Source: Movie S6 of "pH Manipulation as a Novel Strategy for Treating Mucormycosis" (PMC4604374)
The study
The authors expose spores and growing cells of Mucorales fungi, which cause mucormycosis, to different concentrations of acetic acid and to other acids, and test what happens to germination, growth and survival.

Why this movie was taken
Movies S6 to S9 film fungus that had already germinated and was then exposed to different acetic acid concentrations; Movies S1 to S5 film Rhizopus microsporus spores treated before germination. Which concentration, or untreated control, this file shows is not stated. The species is not stated for S6 to S9. Single panel, greyscale transmitted light, no fluorescent marker, 20x long-working-distance objective. The printed clock runs from 0 to 1080 min (18 h) in 217 frames, so about 5 min apart. No scale bar is visible in the first and last frames.

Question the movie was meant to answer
Does the fungus grow over 18 h in this condition, and if so when, where and how fast?

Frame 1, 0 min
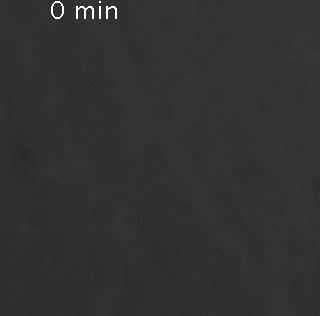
The system is a Mucorales mould, but whether it starts here as spores or germlings is open. The sister films suggest an answer: the nine files fit S1 to S9 in order. The lower-numbered ones I checked open with round, ungerminated spores; 7 and 10 open with swollen or lobed cells. This file would then be S5, the last of the spore-treatment series, rather than S6.

A germinating spore first swells, then extends as a hypha only at its tip. From work on filamentous fungi generally, vesicles there deliver membrane and the enzymes that build the chitin- and chitosan-rich wall, while turgor stretches the new, soft wall. New tips arise by branching.

Acetic acid would test this machinery. Below its pKa of about 4.8 it is mostly uncharged, crosses the plasma membrane and releases protons in the near-neutral cytosol. The cell must then spend ATP pumping protons out, and growth could slow, stop or resume after a lag. Which dose this culture received, if any, is unknown.

At 0 min no spore, germ tube or tip can be traced; the one diffuse dark spot near the field's edge could be a spore or debris. An empty field does not show that fungus is absent, dead or inhibited.

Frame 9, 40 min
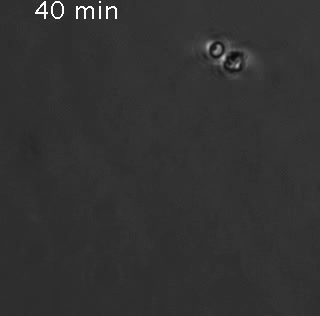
Fungal cells now come into view, but they arrive by drifting rather than growing: a touching pair of rounded bodies starts to enter at the field's edge at 30 min, is fully in by 35 min and lies farther in at 40 min, its arrangement nearly unchanged. Nothing was there at 25 min, and Mucorales spores have no flagella, so liquid flow or settling probably carried them. A faint, out-of-focus ring seen only at 15 min was probably another loose particle passing.

The pair are probably spores, perhaps already swelling, stuck together by their walls. The smaller is smooth and round; the larger is rougher, with granular contents that could be organelles and vacuoles or a damaged cytoplasm. Neither shows a clear germ tube, although one pointing along the light path would be hidden. A mother cell with a bud is also possible.

No tip growth is visible in these 40 minutes, which fits acid arrest, a normal lag before germination or simply sparse cells. The earlier dark spot has not lengthened, so it is more likely debris than a growing germling.

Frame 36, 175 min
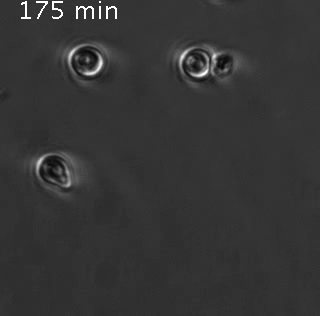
The smooth, round cells are swelling evenly in all directions, as Mucorales spores do before a germ tube emerges. Between 40 and 175 min the smooth member of the pair widens about 1.8-fold, roughly a six-fold gain in volume if spherical, and a lone cell that arrived by 80 min widens about 1.5-fold. Its neighbour in the pair does not enlarge and stays dark and rough, so a focus shift cannot explain the growth; that neighbour is probably dormant, damaged or dead.

In Rhizopus delemar such swelling takes spores from about 5 to 13 µm before the tube appears (PMC6158513). It combines water uptake with synthesis of cytoplasm and new wall over the whole surface, and growth then concentrates at one site. A third cell may be at that stage: it looks round when it drifts in at 150 min and pear-shaped from about 165 min, so its tapered end may be a nascent germ tube, although rolling could also have revealed it. Another touching pair passed through with the flow at 50–70 min.

This rules out complete arrest, so any acid here was tolerated by some cells. The visible cells are still swelling spores.

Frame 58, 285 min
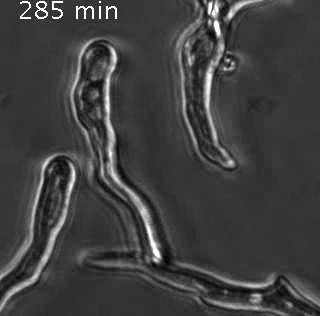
The cells switch from swelling all over to growing at tips, so surface expansion becomes focused on one or two sites. The pear-shaped cell was indeed germinating: its tapered end becomes a tube by 195 min. The lone round cell tapers by 185 min, while the paired cell keeps swelling until about 225 min, then polarises at 230 min and has two opposed tips by 235 min. Its small dark partner still shows no germ tube.

Growth accelerates strongly. The lone cell's tube lengthens about five times faster at 265–285 min than at 210–230 min, and its leading part becomes narrower. Probably more vesicles from a lengthening cytoplasm now feed one small apex. Clear round bodies in the mother cells are probably vacuoles, which would fill space while cytoplasm moves tipward.

At 280–285 min this tube meets a hypha that entered from outside at about 235 min; crossing and contact look alike here. A pointed bump on that hypha may be a new branch.

Any acid present does not block germination or tip growth.

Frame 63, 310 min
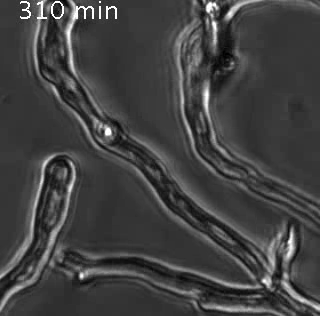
The fungus is turning from single tubes into a branching mycelium, because it keeps adding new tips while existing ones run fast. The pointed bump was indeed a new branch: it is a clear peg by 290 min and keeps lengthening. The germling formed from the paired cell speeds up, its tip covering about 1.4 times more distance in 290–295 min than in the previous five minutes before leaving the field at about 300 min.

The hypha advancing toward the left-hand germling slows, then stalls beside it from about 295 min; by 310 min its end has a second point. Probably the obstructed tip is redirecting vesicles to a new site, as other fungi do.

Between 295 and 300 min the lone-cell germling abruptly straightens and shifts bodily backward. Growth against the crossed hypha may have bent the tube until it sprang free, though flow could also explain this. A round bulge enlarging on it from 300 min is probably a branch pointing along the light path.

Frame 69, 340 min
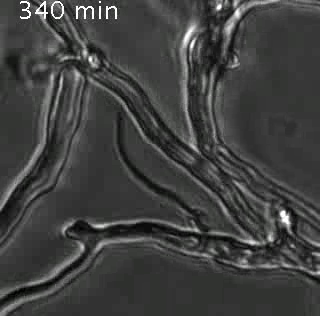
The obstructed hypha escapes by moving growth to a new apex, supporting the redirection guess. Its second point becomes a branch by 315 min and reaches the field's edge by about 320 min, covering roughly 1.4 times more distance in the second five minutes. The original end remains a blunt stub through 340 min, so vesicle supply probably now favours the branch.

The bulging germling also branches: a blurred outgrowth appears beside the bulge at 315 min and lengthens out of focus by 320 min. The peg shows no clear lengthening here; its brightening end may be turning along the light path.

At 335–340 min the left-hand germling shifts bodily toward the bulge, with little change in length beyond its bend, while the branched hypha shifts less. Growth outside the field may be pushing them, or flow may be moving them. The thin curved filament, full-length when it appears at 325 min, probably drifted in.

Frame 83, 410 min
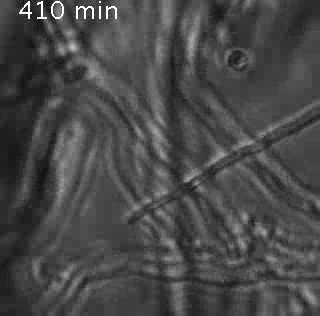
The mycelium is becoming three-dimensional: new hyphae enter above or below the older network, which is itself being displaced. By 395 min a straight hypha enters, and through 410 min its tip advances about a fifth of the field's width every five minutes along one line, roughly one and a half times the paired germling's fastest step. It passes the older hyphae without bending or slowing, so it probably runs in another plane, unlike the hypha that stalled earlier.

The left-hand germling slides away at 350 min and is gone by 360 min, displaced rather than shrinking. The bulge's outgrowth comes into focus by 365 min as a true side branch. The older hyphae blur strongly by 400 min, probably lifted by growth elsewhere, although focus drift may contribute.

The small dark partner is nudged by about half its diameter by 350 min as the hypha of its former neighbour shifts, then stays behind as that hypha moves off it. It is no larger than at the start and has no tube, so it is probably dormant, damaged or dead.

The blunt stub stays inactive through 385 min, while the peg's rounded bright end fits growth along the light path. The thin filament moves with the branched hypha, so it is probably attached rather than loose.

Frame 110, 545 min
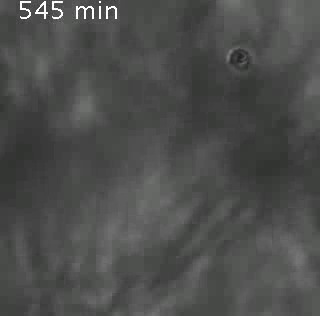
The mycelium keeps extending, but the network is leaving the floor of the chamber, probably becoming a mat suspended above it. The fast hypha holds about a fifth of the field's width per five minutes until its tip passes out of the field by 420 min; its trunk then shifts sideways without clearly lengthening. A second sharp tip enters by 445 min, passes over the small dark partner by 455 min and reaches the opposite edge by 470 min. Its steady advance along its own line shows growth at about the same rate, so these are fast tips supplied by long, established hyphae outside the field. From 475 min its trunk is displaced too. Hyphae then shift and blur until only faint streaks remain at 545 min.

The partner stays sharp and in place throughout, so focus drift, which I allowed for earlier, is an unlikely cause. Hyphae growing elsewhere probably lift the entangled network, although buoyancy or flow could help. Lysis is less likely, because the hyphae blur and move rather than fragment in place.

The partner neither swells clearly nor germinates: probably a dormant or dead spore resting on the floor.

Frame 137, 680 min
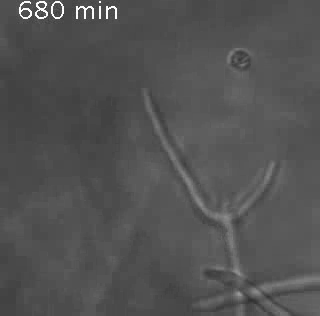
The mycelium sends a new wave of hyphae along the floor of the chamber, the fastest tip growth so far, which supports lift-off and argues further against lysis. A tip enters by 560 min and advances about a third of the field's width every five minutes along its own line until it leaves by 575 min. Behind it a side branch, absent at 570 min, is a short tube by 575 min and reaches the field's edge by 580 min. A second, unbranched hypha crosses from 575 to 590 min at nearly the same pace, swaying sideways as it goes. Such speed probably needs vesicles from a long stretch of cytoplasm.

By 610 min the branched hypha has shifted bodily. Its fork and what is probably a clump stuck to it move by similar amounts, as expected if older wall no longer stretches. The hyphae then blur or leave by 635 min.

Another tip enters by 660 min. By 670 min it has almost stopped and its apex has split into two points; by 675 min there are several, and one arm races ahead. At 680 min two arms remain prominent, one about twice as long as the other. Growth was probably redistributed from one apex to competing new ones.

The small dark partner remains fixed and without a germ tube.

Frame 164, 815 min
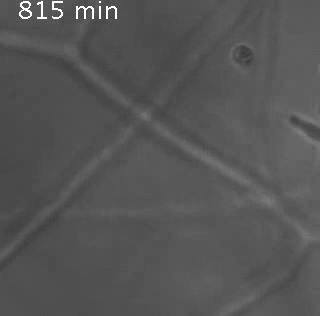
The mycelium is still building: several long runner hyphae extend and branch, so tip growth remains vigorous more than 12 h in. The hypha whose dark tip lay beside the forked hypha at 680 min advances about a quarter of the field's width every five minutes and spans the field by 700 min. Its bend is smooth then, but by 705 min carries a side branch, which reaches the field's edge by 710 min, so a new apex formed behind the tip.

A thin hypha enters at 710 min and crosses it. Its length beyond the crossing grows nearly sixfold from 720 to 745 min, about a seventh of the field's width per five minutes, a slower runner. Another hypha crosses at 720–740 min at about a fifth to a quarter per five minutes, passes over the small dark partner without moving it, and is displaced out of the field by 755 min. Tips in the same mycelium therefore run at clearly different speeds, perhaps because their supplying hyphae differ.

From 750 min the crossed segments shift together and blur but do not clearly lengthen, as expected of set wall behind departed tips, although the thin hypha puts out a short hooked branch at the field's edge by 760 min. At 815 min a fresh tip enters. The partner still has no germ tube.

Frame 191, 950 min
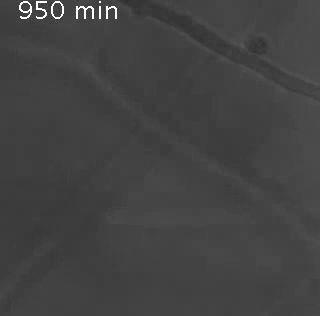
The mycelium is still extending at its tips nearly 14 h in. The hypha that entered at 815 min can be followed along one line, its tip adding about 13% of the field's width every five minutes until it leaves at about 840 min, close to the slower runner's rate. Its trunk then only shifts through 950 min, as mature wall should. A fork at the field's edge shows branching, but its lengthening cannot be followed.

The small dark partner begins to move at 825–830 min, just as the passing tip reaches it. By 875 min it has been pushed aside by about three-quarters of its own diameter, while the deeper network does not follow, so the growing hypha probably pushed it. It then stays beside the trunk, still without a germ tube.

From about 930 min a small knob shows on the trunk's flank where it meets the field's edge; it could be a young branch.

From about 880 min the whole field dims evenly, by about a fifth at 950 min, and the older hyphae fade. Sister cultures that never grew kept constant brightness, whereas those that grew changed, so a thickening mat is likelier than the lamp; lysis is not shown.

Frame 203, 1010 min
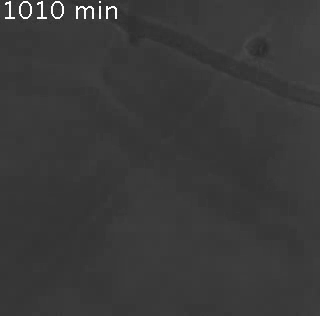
The mycelium is still rearranging, but growth can no longer be read from it: no advancing tip is visible in this hour, which does not show that growth has stopped outside the field. The trunk swings sideways and straightens at a roughly steady pace, its tipward part moving about two and a half times farther than the part nearer its origin. Its width and outline stay continuous, so this looks like a set, intact hypha pulled or pushed by growth elsewhere, although flow could do the same.

The small knob travels with the trunk and stands out more by 1010 min, yet it remains a short stub more than an hour after it was first seen. It could be a young branch that has not begun to run, but a stuck particle or rotation of the hypha could also give this view.

The small dark partner barely moves as the trunk draws away, leaving a gap by 1010 min. It was therefore resting against the hypha, not firmly glued to it, and it still shows no germ tube. The deeper hyphae keep fading as the field dims, which again fits a thickening mat.

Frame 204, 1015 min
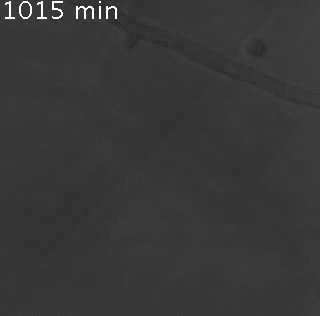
The mycelium shows no measurable tip growth in these five minutes: no new tip enters the field and the trunk keeps its width and continuous outline. The trunk and its knob keep drifting sideways by about 1% of the field's width, at least as fast as before, while the small dark partner moves much less. The swing has therefore not clearly paused, although a focus change makes a single step uncertain; a sustained pull or push from hyphae elsewhere would explain it.

The knob keeps its place on the trunk and stands out a little more, without clear lengthening. A young branch remains possible, but a stuck particle or a stub would look the same.

The trunk's interior looks paler and its lower edge sharper, which could suggest cytoplasm being lost or replaced by vacuoles. The partner's outline sharpens at the same moment, however, so a focus or compression change is likelier than a change in the hypha. The partner still has no germ tube.

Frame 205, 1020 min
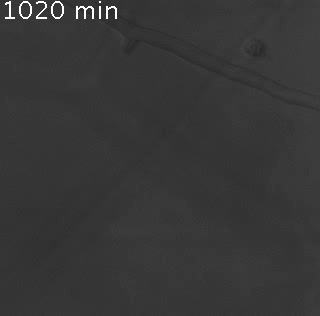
The mycelium shows no tip growth in this field over these five minutes, but the trunk hypha keeps swinging sideways at about the pace of the previous five. Both its side walls now show as continuous, roughly parallel lines, with no collapse or break. That fits an intact mature hypha, although an intact wall does not prove living cytoplasm.

The knob joins the trunk through a flared base, making a short branch or stub likelier than the stuck particle I allowed for. At even the slower runners' rate it would have gained about a seventh of the field's width; it gains nothing measurable, and it has stayed short since about 930 min, so it is probably a paused or very young branch, unless it points along the light path.

The trunk's pale interior and the small dark partner's granular texture emerge together as the whole picture sharpens, so neither shows new vacuolation. The partner still has no germ tube.

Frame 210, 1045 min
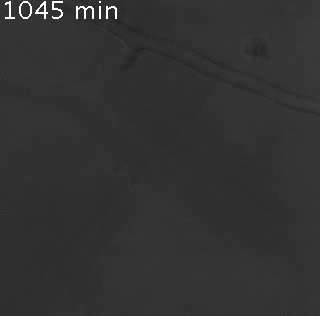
The trunk's knob now behaves like a young branch starting to grow after a long pause. From its junction with the trunk to its end, it lengthens about 1.5-fold by 1045 min and looks more tapered, with small gains from about 1030 min and the clearest step in the last five minutes. A new apex behind the main tip would do this, but the gain is only a few percent of the field's width in 25 min, more than tenfold slower than the earlier runners. Either the apex is still gathering its vesicle supply, or part of the apparent growth is the branch rotating into view.

The trunk also keeps drifting sideways, away from the nearly stationary dark partner, so this is mycelial movement rather than a shift of the view. Its walls stay parallel and unbroken.

The partner's edge shows a small point by about 1035 min, but its outline is blurring too, so I would not call this a germ tube. The deeper hyphae grow fainter as the field darkens further.

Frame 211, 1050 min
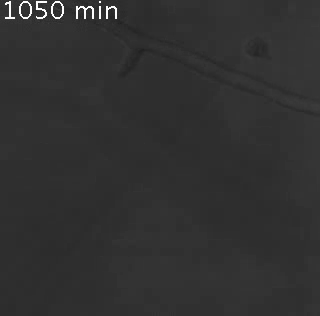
The trunk's side branch is now growing at its tip and speeding up. Over these five minutes it lengthens about 1.3-fold, adding roughly 2–3% of the field's width, approaching its gain over the whole previous 25 min. The trunk and its junction hardly move meanwhile, so sideways drift cannot explain the gain, and rotation into view, which I allowed for at 1045 min, becomes less likely. The apex is still about five times slower than even the slower runners. As in the first germlings, it is probably accelerating as a new vesicle supply route becomes established from the trunk's cytoplasm. That would mean this hypha, laid down more than three hours earlier, is still alive and able to start new growth more than 17 h in.

The trunk's walls stay continuous and parallel. The dark partner keeps its small point even as its outline sharpens, so the point is probably real, but it does not lengthen: a wall irregularity, attached debris or a very early germ tube all remain possible.

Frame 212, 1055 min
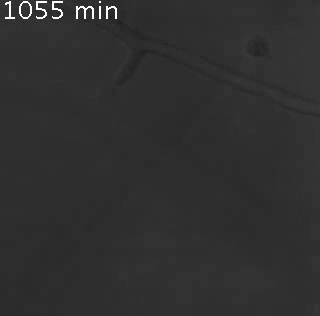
The trunk's side branch keeps growing at its tip, but without a clear further acceleration. It lengthens by about 1.2–1.3-fold in these five minutes, again adding roughly 2–3% of the field's width, while its junction with the trunk hardly moves. The absolute gain matches that of 1045–1050 min, so the speeding up I expected has paused or is too small to resolve at this spacing.

The branch extends along the same line and has become a more even-sided tube than the earlier tapered stub. That fits new wall being added at the apex and setting to a fixed width just behind it. Vesicle delivery from the trunk is probably steady for now, still well below what the fast runners used.

Older trunk wall does not visibly lengthen; its patchy upper edge is probably a compression effect rather than a break. The round body's small point has not lengthened, which weakens the germ-tube reading further.

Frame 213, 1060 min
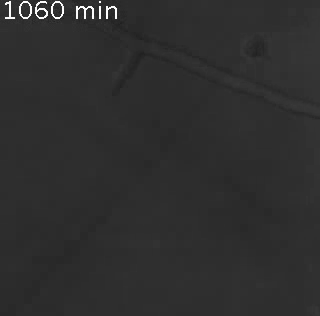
The trunk's side branch keeps growing at its tip, with a further gain of about 1.2–1.3-fold, or roughly 3% of the field's width. Its junction with the trunk barely moves, so the added length lies beyond the old tip rather than coming from drift. The step is at least as large as the previous two, so growth is sustained, but any acceleration is within measuring error.

The apex advances along nearly the same line. In other hyphae, a vesicle cluster held at the tip gives such steady direction, and one is probably now established here. Because the absolute gain is similar each time while the branch gets longer, the tip's own capacity, rather than the branch's length, probably sets its rate for now.

The trunk shows no clear extension or new branch, and the round body still has no germ tube. Deeper hyphae persist as faint streaks, so their fading still need not mean lysis.

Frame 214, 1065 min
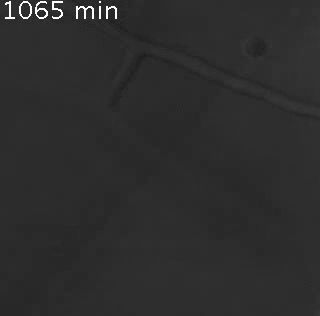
The trunk's side branch is still extending at its apex, adding roughly 3–4% of the field's width as it lengthens about 1.2-fold. Its junction shifts much less than the tip advances and the dark partner stays put, so most of the gain is new tube. The step is at least as large as the last ones, a little over a quarter of the slower runners' pace; any acceleration remains within measuring error.

Behind the tip, the branch now shows a pale interior between two walls, like the trunk's. The picture has also sharpened, so this need not be new vacuolation. No cross-wall is visible at the junction, and the two interiors look continuous. In other Mucorales, hyphae with few septa let parent cytoplasm flow into new branches, so the trunk probably supplies this apex, though a thin septum could be unresolved.

The partner now looks smoothly rounded: its small point, which I called probably real at 1050 min, was probably an imaging effect rather than a germ tube.

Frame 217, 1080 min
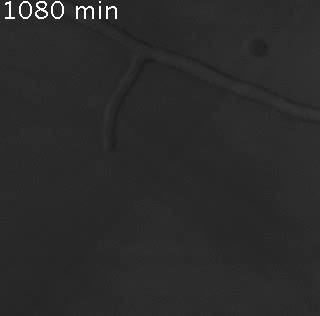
The trunk's side branch finishes the 18 h film still growing, and its tip has now turned. It lengthens about 1.7-fold in 15 min, with steps of roughly 4%, 5% and 5% of the field's width. Compared with 2–3% per five minutes near 1050 min, this shows the modest acceleration I could not resolve at 1065 min, to about two-fifths of the slower runners' pace and a fifth or less of the faster ones'. Vesicle supply to the apex has probably increased.

The bend begins near where the tip stood at 1065–1070 min, and the tube beyond it is new. The apex therefore probably steered, perhaps because its vesicle cluster shifted off-centre, rather than the old wall being pushed into a curve. No obstacle is visible, and the cue is unknown.

The small dark partner, which drifted in attached to a spore that germinated, ends without a germ tube. This condition therefore allows germination, branching and renewed growth from old hyphae; without the dose, acid tolerance cannot be inferred.

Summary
These Mucorales cells grow first by swelling over their whole surface and then by adding wall at hyphal tips, where, from other work, vesicles supply wall-building enzymes and turgor drives expansion. After drifting in from 30 min, smooth round spores swelled until about 180–225 min. They formed tubes from about 195 min, and by 285 min tube extension was about five times faster than at 210–230 min. Branches appeared from 290 min, including one that took over from an obstructed tip. By 340 min wide hyphae crossed the field.

Hyphae then shifted and blurred, probably as an entangled mat lifted, yet new runners kept crossing: at 395–420, 445–470, 560–590, 660–700, 710–745 and 815–840 min. Older trunks moved without clearly lengthening, as set wall should. A stub visible on one trunk from about 930 min lengthened only from about 1030 min, accelerated modestly and curved by 1080 min. One rough, dark spore, the partner of a cell that germinated, never visibly germinated.

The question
Yes, the fungus grows throughout this condition. Swelling is clear at 40–175 min, tube growth at 195–300 min, branching at 290–340 min, fast runners at 395–840 min and renewed growth at 1030–1080 min. Extension is at tips, including new tips on older hyphae. Runners added about 13% to 35% of the field's width per five minutes; the last branch rose from about 2–3% to 5%. Absolute rates lack a scale bar, and drift and lift-off hide total growth. The culture began as ungerminated spores, like sister files 2, 4 and 5, whereas files 7 and 10 open with swollen or lobed cells, so this is probably S5, not S6. File 2 never grew, and tubes appeared at about 295 min in file 4 and 240 min in file 5, later than here. This is probably the lowest dose or the untreated control of the spore series, but no label says so, and acid tolerance cannot be judged.

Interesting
First, the obstructed hypha stalled at about 295 min, then by 310 min grew from a second point while its old end stayed blunt. In Neurospora, head-on contact dissolves the tip's vesicle cluster within minutes before two daughter tips form (PMC6613077); here only one took over, after about 15 min. Stalling and branching are clear; the cause is a guess. Micropatterned barriers with labelled vesicles, compared with unobstructed tips, could test it.

Second, new apices differ greatly in how soon they run. One tip split into several points at 670 min and its arms ran within ten minutes, whereas the trunk's stub waited about 100 min. Supply of vesicles from behind may decide this, but that is a guess. Imaging vesicles and cytoplasmic flow, with laser severing of the trunk on the side of its origin, could test it.

Third, the dark partner never germinated in 18 h while the spore stuck to it did, in the same medium. It did not swell and was only pushed about by passing hyphae. It could be dormant, damaged, dead or not a spore; I am unsure. Viability dyes, then transfer to fresh medium with single-cell tracking, would separate these.

